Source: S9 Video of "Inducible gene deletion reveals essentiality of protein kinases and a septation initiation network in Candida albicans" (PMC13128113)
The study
The authors remove putative essential protein kinases from C. albicans, by inducible gene deletion or by auxin-induced degradation of a degron-tagged protein, and film what the cells then do. One target is the predicted kinase encoded by the uncharacterized gene orf19.5376.

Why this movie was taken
It is the untagged control for the orf19.5376 degradation movie. The kinase here carries no degron tag, so the auxin analog should not remove it. The strain is probably the heterozygous mutant with one untagged orf19.5376 allele (SC5314 background), as named for the matching staining control; the movie caption says only "control cells". Cells grown in YPD were placed in a dish under a YPD agar pad with 1 µM 5-Ad-IAA (auxin analog) at 30°C. Single panel, transmitted-light DIC, no fluorescent marker. One image every 5 min; the printed clock (hours:minutes) runs from 00:00 to 10:00. No scale bar is visible in the frames shown.

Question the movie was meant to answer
How do cells with the untagged kinase grow and divide, and what shape do they take, in the presence of the auxin analog?

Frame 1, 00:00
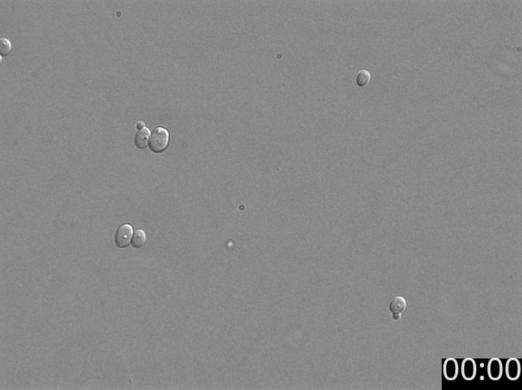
These are Candida albicans cells growing as budding yeast, the form favoured by YPD at 30°C. In each cycle, a yeast cell commits to division late in G1 and Cdc42 polarises actin and secretion to one site, where a bud emerges. Septins mark the neck, growth in the bud shifts from tip-directed to all-round, the nucleus divides across the neck, and a septum is built and then digested so mother and daughter can part. Protein kinases control most of these steps. The experiment asks whether this cycle and the oval yeast shape persist in the auxin analog when the orf19.5376 kinase has no degron and so should stay intact; any defect here would point to the drug, the mounting or the strain background rather than to kinase loss.

At the start the population is sparse and unsynchronised. Two cells carry small round buds, so they have recently begun a cycle, while the lone oval cell shows no bud and is probably in G1. The two touching pairs, each a larger and a smaller cell, are probably mothers and daughters that have not separated, although DIC cannot show whether their septa are complete. All have smooth oval outlines, with no hyphae or pseudohyphae. This frame is only the baseline and cannot yet show growth or a drug effect.

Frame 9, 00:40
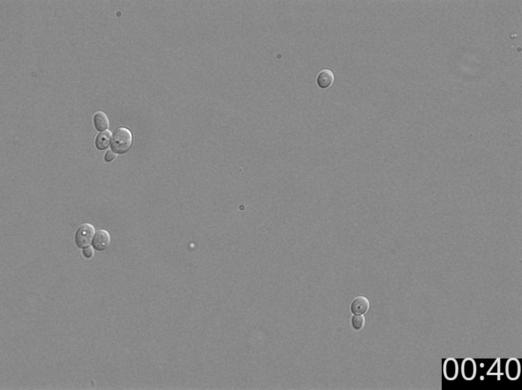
The cells are cycling actively: secretion and wall synthesis are directed into buds, while mothers that already carry a bud enlarge little. On the smaller cell of the upper pair, the bud has grown from a small knob to about its mother's size. The bud on the isolated mother has also enlarged several-fold. Both are oval with narrow necks, as in yeast growth, with no germ tube.

The larger cell of the lower pair put out a new bud by 00:35, and the larger cell of the upper pair probably did the same, though its bud lies close to the junction with its partner. Partners budding at different times, and the lower pair's new bud arising away from its existing partner, suggest the cells in each pair had already divided and simply stayed attached. The lower pair's smaller cell and the lone cell have enlarged without budding, probably still growing toward the G1 size threshold.

So far, the analog has blocked neither bud emergence nor bud growth; no complete cycle has yet been followed.

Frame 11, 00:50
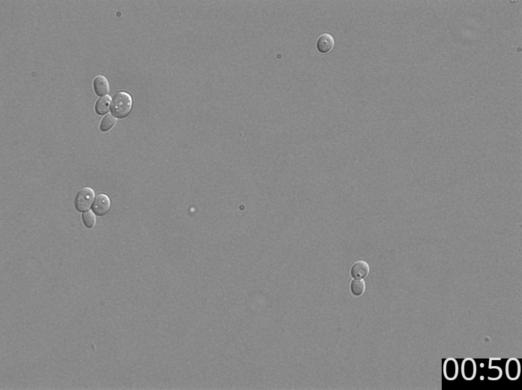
The two youngest buds are in their fast growth phase, with their mothers' wall-building still directed into them. In ten minutes the buds on the larger cell of each pair have grown about one and a half times longer and less in width, becoming narrow ovals while the mothers stay nearly the same size. This fits delivery of secretory vesicles along actin cables mainly to the bud tip, before growth spreads over the whole surface. The upper bud's tapered base now points back to the larger cell, strengthening the earlier assignment of its mother.

The two older buds have enlarged only slightly. In budding yeasts, bud growth commonly slows as mitosis approaches, so these cells may be near that stage, but DIC here does not show the nuclei. Both older buds remain attached, so separation is not yet evident.

The lone cell and the lower pair's smaller cell are still unbudded, probably in G1. The short, oval buds with constricted necks remain yeast-like, despite the analog.

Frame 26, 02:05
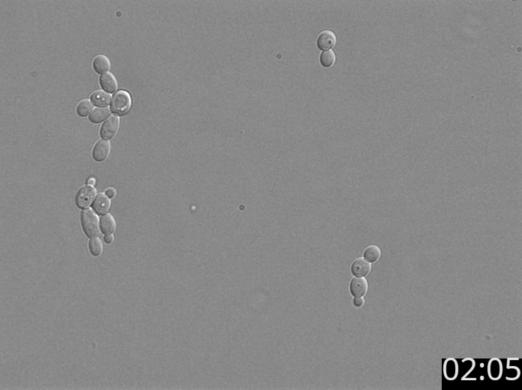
The cells have completed cycles and started new ones, so the analog leaves division running. Counting buds, bodies have risen from 10 to 22 in 75 minutes. Buds seen earlier are now mothers themselves, which implies that they received nuclei, though DIC does not show this.

The upper pair's older bud rebudded by 01:15, supporting the guess that it was near mitosis; its mother followed by 01:25. The larger cell's daughter, only a nub at 00:30, carried its own bud by 01:20, so its bud-to-bud interval was just 50–55 minutes. The lower pair's first daughter also budded before its mother, whereas the isolated mother budded about 25 minutes before hers. Daughters this large probably need little extra G1 growth to reach Start. The lower pair's larger cell took about 85 minutes between buds. The two cells that had stayed unbudded, the lower pair's smaller cell and the lone cell, budded by 01:05 and 01:20, ending their long unbudded phases.

Most daughters budded at the pole opposite their birth site, making short attached chains. Some are elongated, but constricted necks and rounded to oval new buds remain yeast-like, without hyphae. Continued attachment probably reflects slow septum digestion rather than failed cytokinesis.

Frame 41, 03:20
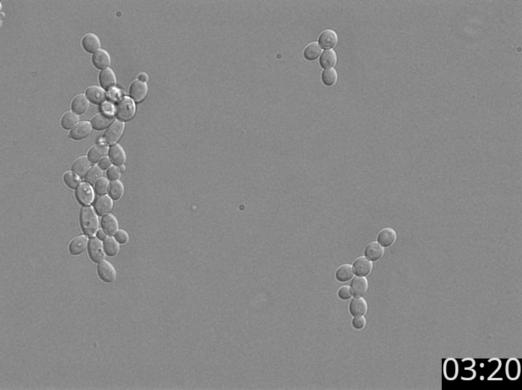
The cells are growing exponentially: bodies, counting buds, have risen from 22 to roughly 47 in 75 minutes, although overlap makes the crowded count approximate. The formerly lone cell rebudded by 02:35 and its daughter by 02:40, about 75–80 minutes after that first bud emerged. The isolated lineage went from four bodies to eight, with one mother-daughter couple budding together by 02:35 and the other by 03:00. This near-synchrony supports the idea that large daughters need little extra G1 growth.

Daughters still place first buds opposite the birth end, whereas several mothers now bud beside older necks or from their flanks, so chains branch. In yeasts, cortical landmarks guide Cdc42 to such sites.

The two large groups met by 02:30 as facing buds grew together, then cells were displaced sideways, probably by growth pressure. The very bright bodies in the upper group enlarged from small buds, so they are probably buds growing out of focus rather than dying cells. New cells remain oval with constricted necks, and the analog causes no evident arrest.

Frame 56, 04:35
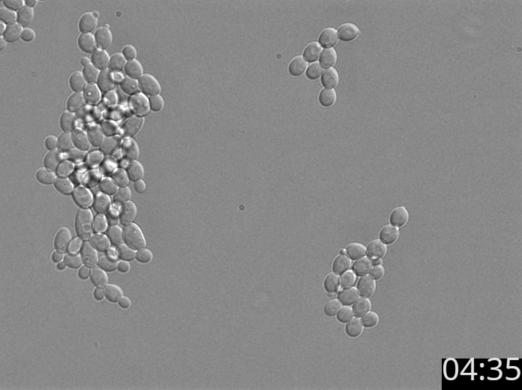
The cells keep cycling at about the same pace four and a half hours into the analog, with no sign of arrest. The once-lone cell's lineage doubled from four bodies to eight. One mother-daughter couple budded by 03:40 and the other by 03:50, roughly 65–70 minutes after the previous round, so couples still pass Start nearly together. Its outermost new daughter is already becoming pointed at the far end, probably the start of its own bud. The isolated lineage rose from eight to about 19, filling in from a branched chain to a cluster as mothers and daughters budded sideways.

The two large groups have merged into one mass, and a colony founded outside the field now shows at the field's edge beside it. At the groups' junction, a small bright bud enlarged into an oval cell by 03:45, supporting out-of-focus growth rather than death. Bright bodies then multiplied in the interior, probably because crowded cells bud or are pushed out of plane under the pad. Edge cells bud outward into free space. Some cells are large or elongated, but visible necks remain constricted and no hyphae have formed.

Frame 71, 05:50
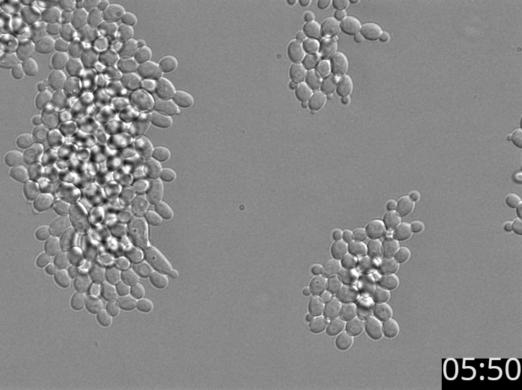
The cells are still dividing exponentially nearly six hours into the analog. The once-lone cell's lineage has gone from eight bodies to over 20 and the isolated lineage from about 19 to about 50, both counts approximate. That exceeds one doubling because the next round of small buds has already begun. The pointed end seen at 04:35 was indeed a bud, obvious by 04:50; about 65 minutes later, by 05:45, that daughter had budded again beside its neck and its own full-sized offspring carried a first bud at the free end.

Colonies are beginning to merge: by 05:25 the colony from outside the field had joined the large mass along one side. The mass is also piling up. Its out-of-plane core has spread across most of the interior, while rim cells keep budding outward in one layer, and the isolated lineage started its own core by about 05:25. Probably each colony's centre runs out of lateral space and pushes daughters upward.

One lower-edge cell is tapered and nearly twice normal length. It grew from the tip of the unusually large cell beside it, emerging at about 05:10, and already carries a small bud with a constricted neck. Such outliers are few and neighbours remain oval, so a local or lineage-specific cause seems likelier than a general drug effect.

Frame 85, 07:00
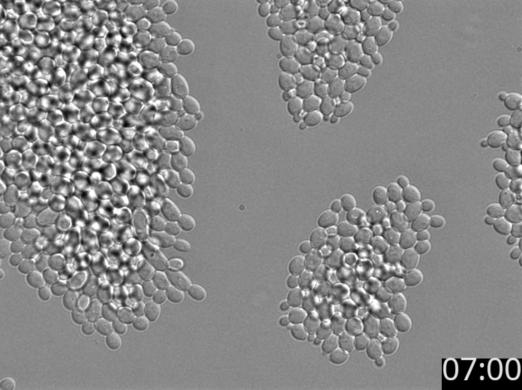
The cells are still cycling at an undiminished pace seven hours into the analog. The isolated lineage has roughly doubled again in 70 minutes, from about 50 to about 100 bodies, though its spreading core hides some. The once-lone cell's lineage can no longer be counted separately, because neighbours from outside the field have joined it and filled the gap beside its side chain.

The last gap between the large mass and the outside colony that joined it closed by about 06:25. The out-of-plane core now reaches almost to the free edge, leaving a thin rim, while that edge advanced only about one and a half cell widths. Much of the growth therefore probably goes into stacking under the pad.

The bud on the tapered outlier at the lower edge became an oval daughter by 06:15, which itself rebudded by 06:45; the outlier made a second bud beside that neck by 06:45. Its unusually large mother also budded again by 06:00. Both outliers therefore keep dividing and make oval progeny, arguing against a lasting filamentous switch. Rim buds remain oval with constricted necks, without hyphae.

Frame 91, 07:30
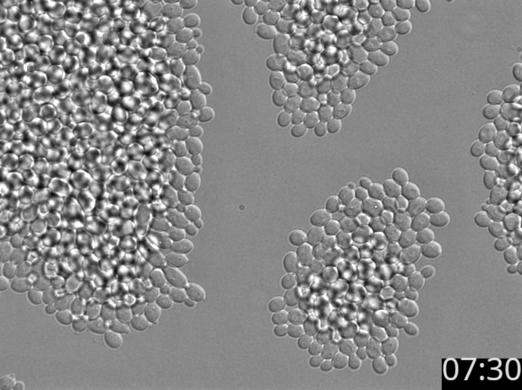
The cells are mostly in the bud-growth part of the cycle, and their daughters are filling out at the usual pace. In the isolated lineage, many of the tiny buds that studded the rim at 07:00 are now ovals approaching their mothers' size, and only a few new small buds have appeared. Thirty minutes is less than half the roughly 70-minute cycle, so this looks like one round of buds maturing rather than a slowdown.

This colony's outline has grown by roughly a fifth, somewhat less than the third expected from that doubling time, and its out-of-plane core has widened, so some growth is probably going into stacking.

The once-lone cell's colony now follows the same course: a few bright interior bodies at 07:00 became a broad core by 07:30, while its tip stays one layer of closely packed cells. Similar cores in separate colonies support crowding as the cause. Rim cells remain yeast-like, without hyphae or arrest.

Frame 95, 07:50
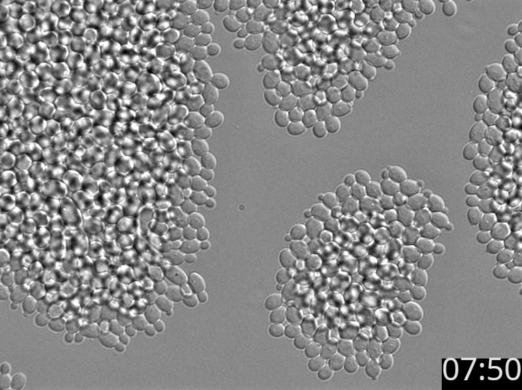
The cells have started another round of budding, so the wave of daughter growth seen at 07:30 has led into a new cycle instead of an arrest. In the isolated lineage, small new buds now stud the rim. At its outer corner, two neighbouring full-sized cells that had no evident buds at 07:30 each carry one by 07:50. Because many rim cells share recent ancestry, they probably reach Start close together, with Cdc42 again marking sites that mostly face free space.

That colony's outline has expanded by only about a tenth, half the growth expected in 20 minutes, while its out-of-plane core has widened, so stacking probably still absorbs much of the new mass. The large mass has pushed its free edge out by about two-thirds of a cell width, and its core has followed. At its lower corner, a small bud has filled out as cells shifted, probably under growth pressure.

A few large or elongated cells remain inside the mass. The new rim buds are rounded and yeast-like, without hyphae, nearly eight hours into the analog.

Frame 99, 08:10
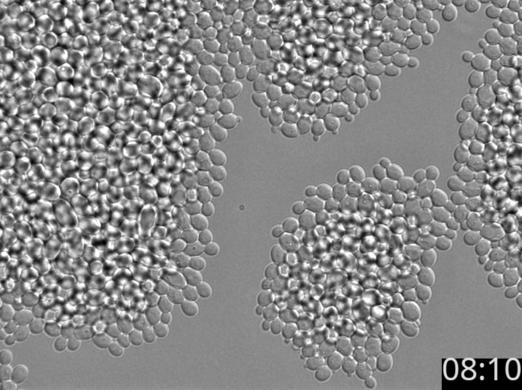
The cells keep budding, and their growth is now bringing more colonies into contact. The large mass and the once-lone cell's colony touched along their nearest edges by 08:00, and the seam between them lengthened over the next ten minutes. The isolated lineage's budding outer corner met the colony entering from outside the field by about 08:05. Both sides contributed advancing rim cells, with no sign that contact stops growth.

In the isolated lineage, several rim buds seen at 07:50 have swollen into ovals. At the once-lone colony's tip, full-sized cells that looked unbudded at 07:50 now carry tiny buds facing free space, so this group probably passed Start slightly later.

Just inside the large mass's rim, a small bright body appeared between flat-packed cells by 07:55 and persisted. It is probably a bud pushed out of plane, which would show how enclosed cells extend the core outward.

The large oval cells inside the mass persist without becoming filaments, and rim cells remain yeast-like after eight hours in the analog.

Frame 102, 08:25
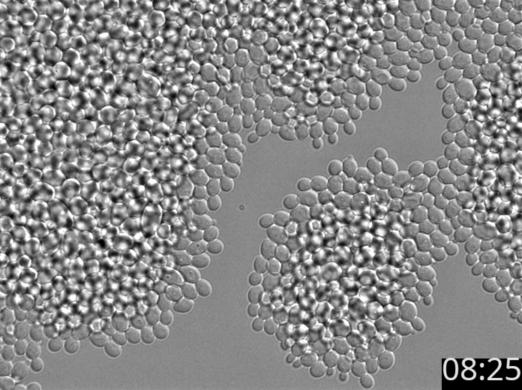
The cells continue budding without a visible slowdown, and their rim growth is now joining the colonies into one sheet. The once-lone cell's colony met the neighbour from outside the field by about 08:20, and their seam had lengthened by 08:25. The isolated lineage's contact with that neighbour widened from a few touching cells into a broad junction. A small group below the large mass also reached its edge. Seam cells pack into closely fitted, somewhat angular shapes, probably pressed together as both sides keep growing.

Contact also moves whole colonies. The isolated lineage's flank nearest the neighbour, almost stationary before they met, shifted about a fifth of a cell width away from it in 15 minutes, and the opposite flank moved nearly half a cell width toward the large mass. The neighbour is probably pushing it, although the lineage's own growth adds to the second figure.

At the once-lone colony's tip, the tiny buds seen at 08:10 are now small round-to-oval buds with constricted necks. The large oval cells inside the mass remain unfilamented but have become harder to trace, probably as surrounding cells stack or shift focus. The analog still causes no arrest or hyphal switch at the rim.

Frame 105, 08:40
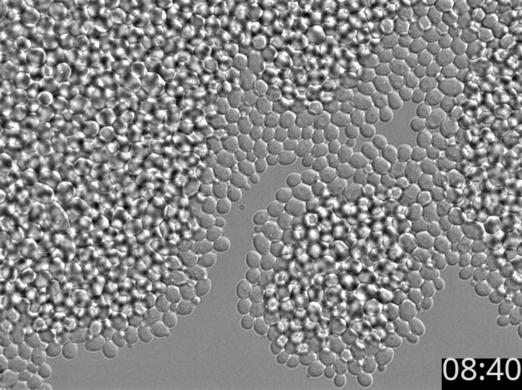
The separate colonies are becoming one sheet because growing cells throughout them push their outermost relatives together. The once-lone cell's colony and the isolated lineage, still apart at 08:30, touched by 08:35 and were joined along a broad seam by 08:40. Together with the neighbour from outside the field, they closed off a small pocket of free space, which is shrinking as its rim cells advance.

This closure is too quick for a few facing buds to fill the gap. Whole groups of cells also shifted, so pressure from growth deeper in the colonies, perhaps with some stacked cells returning to the bottom layer, probably moved the rims. Seam cells remain distinct but pack into angular shapes.

Small buds along the isolated lineage's lower rim have enlarged, so growth continues. Inside the large mass, one large oval cell blurred while another's outline sharpened, supporting shifts in focus rather than loss. No hyphae are evident at free edges.

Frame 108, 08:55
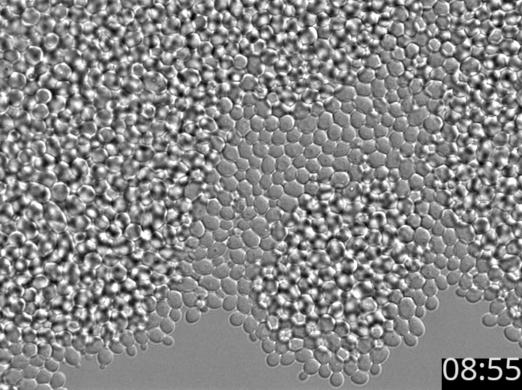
The cells have closed the last interior gaps, joining the large mass, the isolated lineage and their neighbours into one sheet with a single scalloped front. The small pocket was filled by 08:50. The channel between the large mass and the isolated lineage, about one and a half cell widths across at 08:40, closed from its blind end toward the open side, with a slit left at 08:50 and continuous contact by 08:55.

The two single-layer rims and the gap became one layer of closely packed, angular cells. Sideways displacement did part of this: the isolated lineage's near flank moved about half a cell width or more toward the large mass, which stayed in place. The remainder is still fast for the roughly 15% growth expected in 15 minutes, so besides budding the rims were probably fed by cells pushed out or dropping down from the cores.

The isolated lineage's lower rim hardly advanced, so this movement was uneven; fluid or pad forces in the narrow gap may have helped. Small buds on the free edges remain yeast-like, and the large oval cells inside the mass persist without filaments.

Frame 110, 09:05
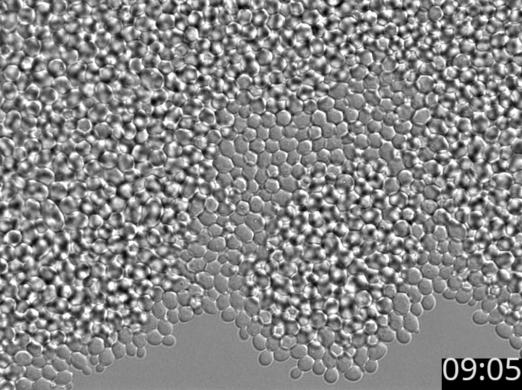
The cells have run out of lateral room in the new seam, and the single layer there is now giving way to stacking. The isolated lineage and the neighbour beyond it moved toward the large mass by about a third to a half of a cell width. The large mass moved too, by about a quarter of a cell width in the same direction, and the whole field shifted slightly away from the free front, which may be stage drift or a common movement. The net squeeze on the seam is therefore small in these ten minutes. Even so, the isolated lineage's out-of-plane core spread into the flat zone, and scattered bright-rimmed bodies appeared among the packed cells. These are probably buds or whole cells being forced up from the layer, though DIC cannot separate newly formed buds from displaced cells. The spreading at 08:55 was therefore short-lived: once the gap closed, growth pressure turned upward again.

The two notches in the free front filled slightly at their deepest points, while the isolated lineage's tip hardly advanced. Its small rim buds stay rounded, with constricted necks. The large oval cells inside the mass remain without filaments, so there is still no sign of a drug effect after nine hours.

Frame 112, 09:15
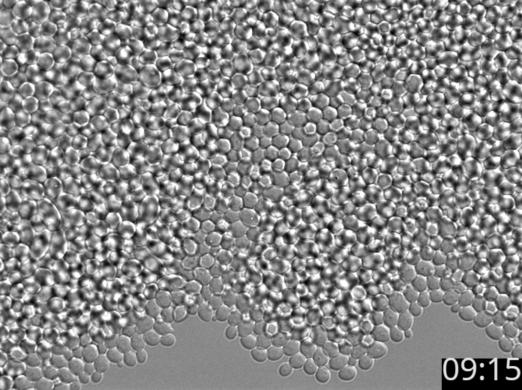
The cells squeezed in the new seam are buckling out of their single layer, so the stacking that began at 09:05 is now overtaking it. In ten minutes the flat-packed zone has shrunk to roughly half its area or less. The core of the colony beyond the isolated lineage has spread over its side, and bright-rimmed bodies have multiplied among the remaining angular cells. About 10% growth would be expected in this time, so displacement probably contributes more than new budding. Free-edge cells remain sharply outlined, which argues against a general focus change.

The isolated lineage and that neighbour have shifted about half a cell width toward the large mass, which itself moved about half as far in the same direction. The difference, roughly a quarter of a cell width, is what narrows the seam and keeps it compressed.

Several small buds along the free front have swollen into ovals, so growth there continues. The large oval cells inside the mass are still traceable, and no hyphae are evident.

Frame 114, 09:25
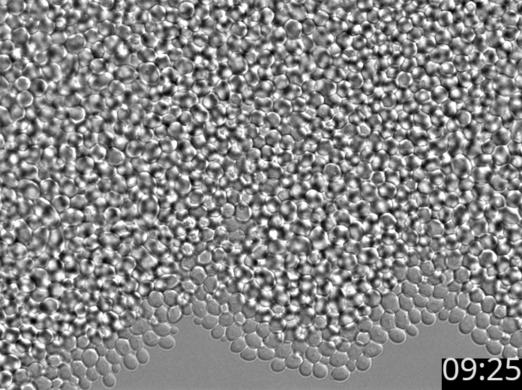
The cells have now almost completely replaced the seam's single layer with a stack. Only a small flat patch survives near its lower end, where the isolated lineage meets the large mass, and scattered angular outlines elsewhere are surrounded by bright-rimmed, out-of-plane bodies.

The squeeze is one-sided. The isolated lineage and the colony beyond it moved about half a cell width toward the large mass, whose cells moved much less. These neighbours therefore shift together, probably pushed by growth from beyond the field, and compression at the seam forces cells upward.

At the free front, where lateral room remains, the farther notch filled by about a cell length at its deepest point, through inward displacement and probably budding. On its near side, a tiny bud swelled into a small oval within ten minutes. Bud growth therefore continues, and rim cells remain yeast-like without hyphae in the analog.

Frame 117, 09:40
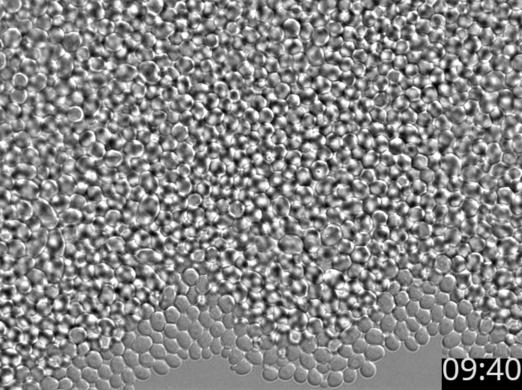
The cells are filling the free front's notches much faster than budding alone could, while compression has finished stacking the seam behind them. The notch between the large mass and the isolated lineage filled by two to three cell lengths at its deepest point, over one of them in the first five minutes, leaving a broad wedge of flat, angular cells. Only about 15% growth is expected in 15 minutes. Cells were therefore probably squeezed forward from the seam and inward from both flanks, as when the channel closed by 08:55. The farther notch filled more slowly, and the isolated lineage's tip hardly advanced.

The seam's last flat patch is now covered. The isolated lineage shifted another half cell width, and its neighbour about two-thirds, toward the large mass, which no longer moved, so the push remains one-sided.

Several large oval or elongated cells inside that mass have sharper outlines, probably from small focus shifts. They remain rare and unfilamented; rim cells stay yeast-like.

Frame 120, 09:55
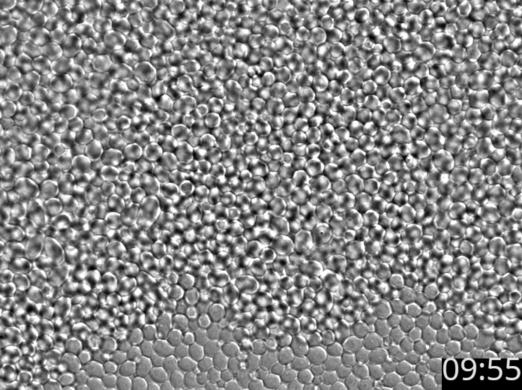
The cells have filled the last free space visible in the field, so no open front remains in view. Both remaining pockets shrank by 09:45 and were closed by 09:50. A row of cells also appeared from beyond the field, facing the farther pocket, so another colony probably helped close it. As in earlier closures, this outpaced budding and probably relied mainly on displaced cells.

With lateral room here gone, rim cells have packed into angular shapes and stacking is starting among them. By 09:55 small rounded bodies lie among the flat cells near the large mass, either buds or cells being lifted from the layer. The push remains one-sided: the isolated lineage's far flank shifted a little under half a cell width toward the large mass, whose adjoining cells hardly moved.

Large oval cells persist inside that mass, and the flat layer shows no hyphae. Nearly ten hours in the analog have therefore produced no evident arrest or filamentous switch, although crowding now hides individual cycles.

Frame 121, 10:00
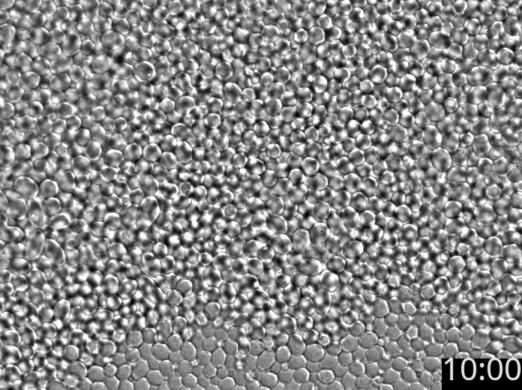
The cells are now stacking where they were last able to spread: with the free front gone, growth pressure is lifting the packed single layer. In five minutes, out-of-plane cells have covered one to two cell rows at the upper edge of the filled farther pocket, and more rounded bodies sit among the flat cells in the wedge beside the large mass. Only about 5% growth is expected in this time, so this is probably mostly displacement. The isolated lineage's far flank moved about a quarter cell width toward the large mass, which stayed nearly still.

The earlier, countable part of the movie answers the question best. The isolated lineage grew from two bodies to about 100 in seven hours, a doubling time near 75 minutes, with oval buds, constricted necks and no hyphae. Large outliers persisted but stayed rare. Thus the analog and mounting do not themselves cause arrest or filamentation. This control cannot show whether the degron tag alone affects the kinase.

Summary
Candida albicans yeast cells multiply by polarising secretion and wall growth to one site, filling a bud there, dividing and then rebudding. Here a few oval cells or pairs at 00:00 entered this cycle without synchrony. By 02:05 their buds had become mothers, and daughters usually budded away from the birth end, making chains. Sideways budding then turned the chains into clusters (04:35). The isolated lineage went from two bodies to about 100 by 07:00, a doubling time near 75 minutes.

Colonies began to merge by 05:25, when one from outside the field joined the large mass. As colony centres ran out of lateral room, cells stacked out of plane, while rim cells kept budding into free space (05:50–08:10). The remaining colonies met from about 08:00 and had joined into one sheet by 08:55. The gaps closed faster than budding alone allows, so growth pressure probably displaced whole groups of cells. The newly filled single layer then gave way to stacking (09:05–09:40). The last free space in the field closed by 09:50, and stacking was spreading into that layer at 10:00.

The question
In the auxin analog, cells with the untagged kinase bud, divide and rebud about every 50–90 minutes. They remain mostly round to oval with constricted necks, and form no evident hyphae. The movie answers this clearly for roughly the first seven hours: 00:00–02:05 show complete budding cycles, 04:35 shows yeast-form clusters, and rim cells at 08:10 show continued budding. After about 09:00 the answer is partial, because crowding hides individual cycles and makes cells angular. In the companion movie of cells with the degradable kinase, by contrast, buds are already long and tubular by 02:05.

The analog and mounting therefore do not by themselves cause arrest or filamentation. Between 03:30 and 05:00 the covered area doubles in about 75 minutes, no slower than in the paper's wild-type movie (about 80), and the analog had no effect on SC5314 growth in liquid culture in other work (PMC13621846). A small effect could still be missed in single fields. Kinase level, nuclei and septa are not visible, and the effect of the tag is untested.

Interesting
1. Rare large or elongated cells persist inside the large mass, which grew from the two founding pairs and a colony from outside the field. One unusually large cell made a tapered daughter, and both went on to make oval progeny (05:10–06:45). They could reflect raised ploidy, delayed mitosis or the strain background; elongated cells also appear early in the auxin-treated orf19.3456 control, so they are not unique to this strain. Their presence is fairly certain, the cause is not. Lineage tracing with a nuclear marker, DNA-content measurement and a wild-type comparison would test this.

2. Daughters often rebudded with, or before, their mothers (01:15–04:00), one within 50–55 minutes of first emerging. Large daughters may need little extra G1 growth to reach Start. The timing is clear in a few couples, but the mechanism is a guess. Measuring birth size and time to budding in many cells, in rich and poor media, would test it.

3. The isolated lineage hardly moved until its neighbour touched it at about 08:05, then shifted steadily toward the large mass as gaps closed and seams stacked (08:10–10:00). Confined colonies may store pressure and release it sideways before buckling upward; bacterial microcolonies under agarose also pass from planar to three-dimensional growth (PMC4208374). The movements are clear, but the forces are inferred, a shift of the whole field adds to them around 09:05, and pad or fluid effects could contribute. Three-dimensional imaging, pads of different stiffness and halting growth just before contact would separate these.

